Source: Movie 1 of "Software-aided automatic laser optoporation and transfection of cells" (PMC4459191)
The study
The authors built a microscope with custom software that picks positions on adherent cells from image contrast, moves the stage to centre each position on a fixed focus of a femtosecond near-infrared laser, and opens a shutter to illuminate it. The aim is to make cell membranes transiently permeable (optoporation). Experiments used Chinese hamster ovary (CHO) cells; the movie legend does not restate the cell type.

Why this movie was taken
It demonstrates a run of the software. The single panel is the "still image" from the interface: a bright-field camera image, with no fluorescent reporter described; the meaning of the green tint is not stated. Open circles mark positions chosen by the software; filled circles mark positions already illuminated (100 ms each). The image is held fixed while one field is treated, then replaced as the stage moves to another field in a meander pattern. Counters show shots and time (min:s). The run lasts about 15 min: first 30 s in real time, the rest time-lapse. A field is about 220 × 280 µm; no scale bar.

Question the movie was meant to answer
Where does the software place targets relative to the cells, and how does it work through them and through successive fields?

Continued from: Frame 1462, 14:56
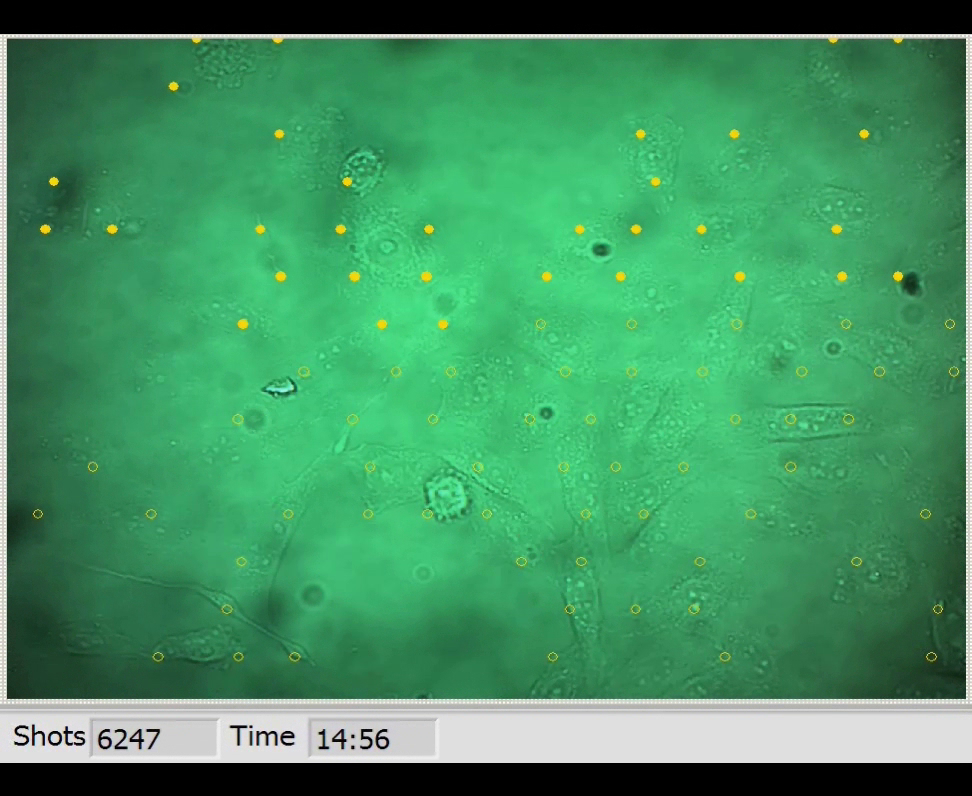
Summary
A focused femtosecond pulse train can open a cell's membrane briefly, admitting cargo until repair, typically calcium-triggered, closes it. This movie shows only where adherent, probably CHO, cells were exposed; images are held, so pore opening, resealing, uptake and survival are unseen.

The first field's cells were treated by 00:15 (106 shots) and the second's by 00:29 (211). Shots then continued at about 140–150 ms each, reaching 6,247 at 14:56 with the last field unfinished. Cells varied in dose because cover varied: the 73 completed fields took 31 to 131 shots, and this number rose closely with image texture (rank correlation about 0.9). Sparse layers drew few targets (53 at 01:01, 37 at 01:08, 31 at 14:35), while spindle-rich layers drew over 100 (about 120 at 09:43). Vesicles and granules inside spread cells attracted targets even where outlines were faint.

Spread cells often had several nearby marks, and rounded cells were marked on the rim, inside, twice or not at all. Repeat hits came 0.15–1.3 s apart, probably before resealing, for which 10–100 s has been reported in CHO cells (cited in PMC10308995).

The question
The movie answers the procedural question clearly and the cellular targeting question partly. Targets lie in rows about 15 µm apart, on contrast from cell edges, granules and vesicles, without consistent placement over nuclei or one target per cell. Rounded cells are often marked on the flank swept first (07:02), though not always; averaged over the run, contrast was about 30% higher on the side just after a mark than just before it. Some targets abut fixed optical spots (00:29, 07:02, 11:03, 14:56); the four most repeated positions were marked in over half the fields, and such positions probably account for about 5% of shots, more in sparse fields. These pulses probably miss cells.

Each field is treated row by row in one direction (00:02, 11:03, 14:56), then replaced. The clump continuing across a border (07:34–07:41), with a shared strip about 11 µm wide, supports adjoining fields with slight overlap; I could not trace the whole meander. Faint borders prevent an exact count of hits per cell.

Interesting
Closely timed hits may create distinct dose classes. The rounded cell at lower left at 11:03 was marked on opposite flanks about 150 ms apart. The timing is certain, but overlapping injury is only probable. Calcium imaging with propidium iodide entry, varying the interval on single cells, would test whether repeat hits add cargo or cause death.

Refractile, lobed or beaded cells were present before their own targets were lit (14:56). They may be blebbing, dying or poorly attached, with already leaky membranes. I am confident of the shapes and moderately confident of stress. Annexin V and a viability dye before and after treatment, with unshot controls, would separate prior damage from laser injury.

Touching rounded pairs often received unequal exposure (00:29). If they are daughters joined by an open bridge, cargo or calcium could pass between them; I am unsure, since they may simply be neighbours. Hitting one partner with a small dye present, then staining midbody tubulin, would test this.

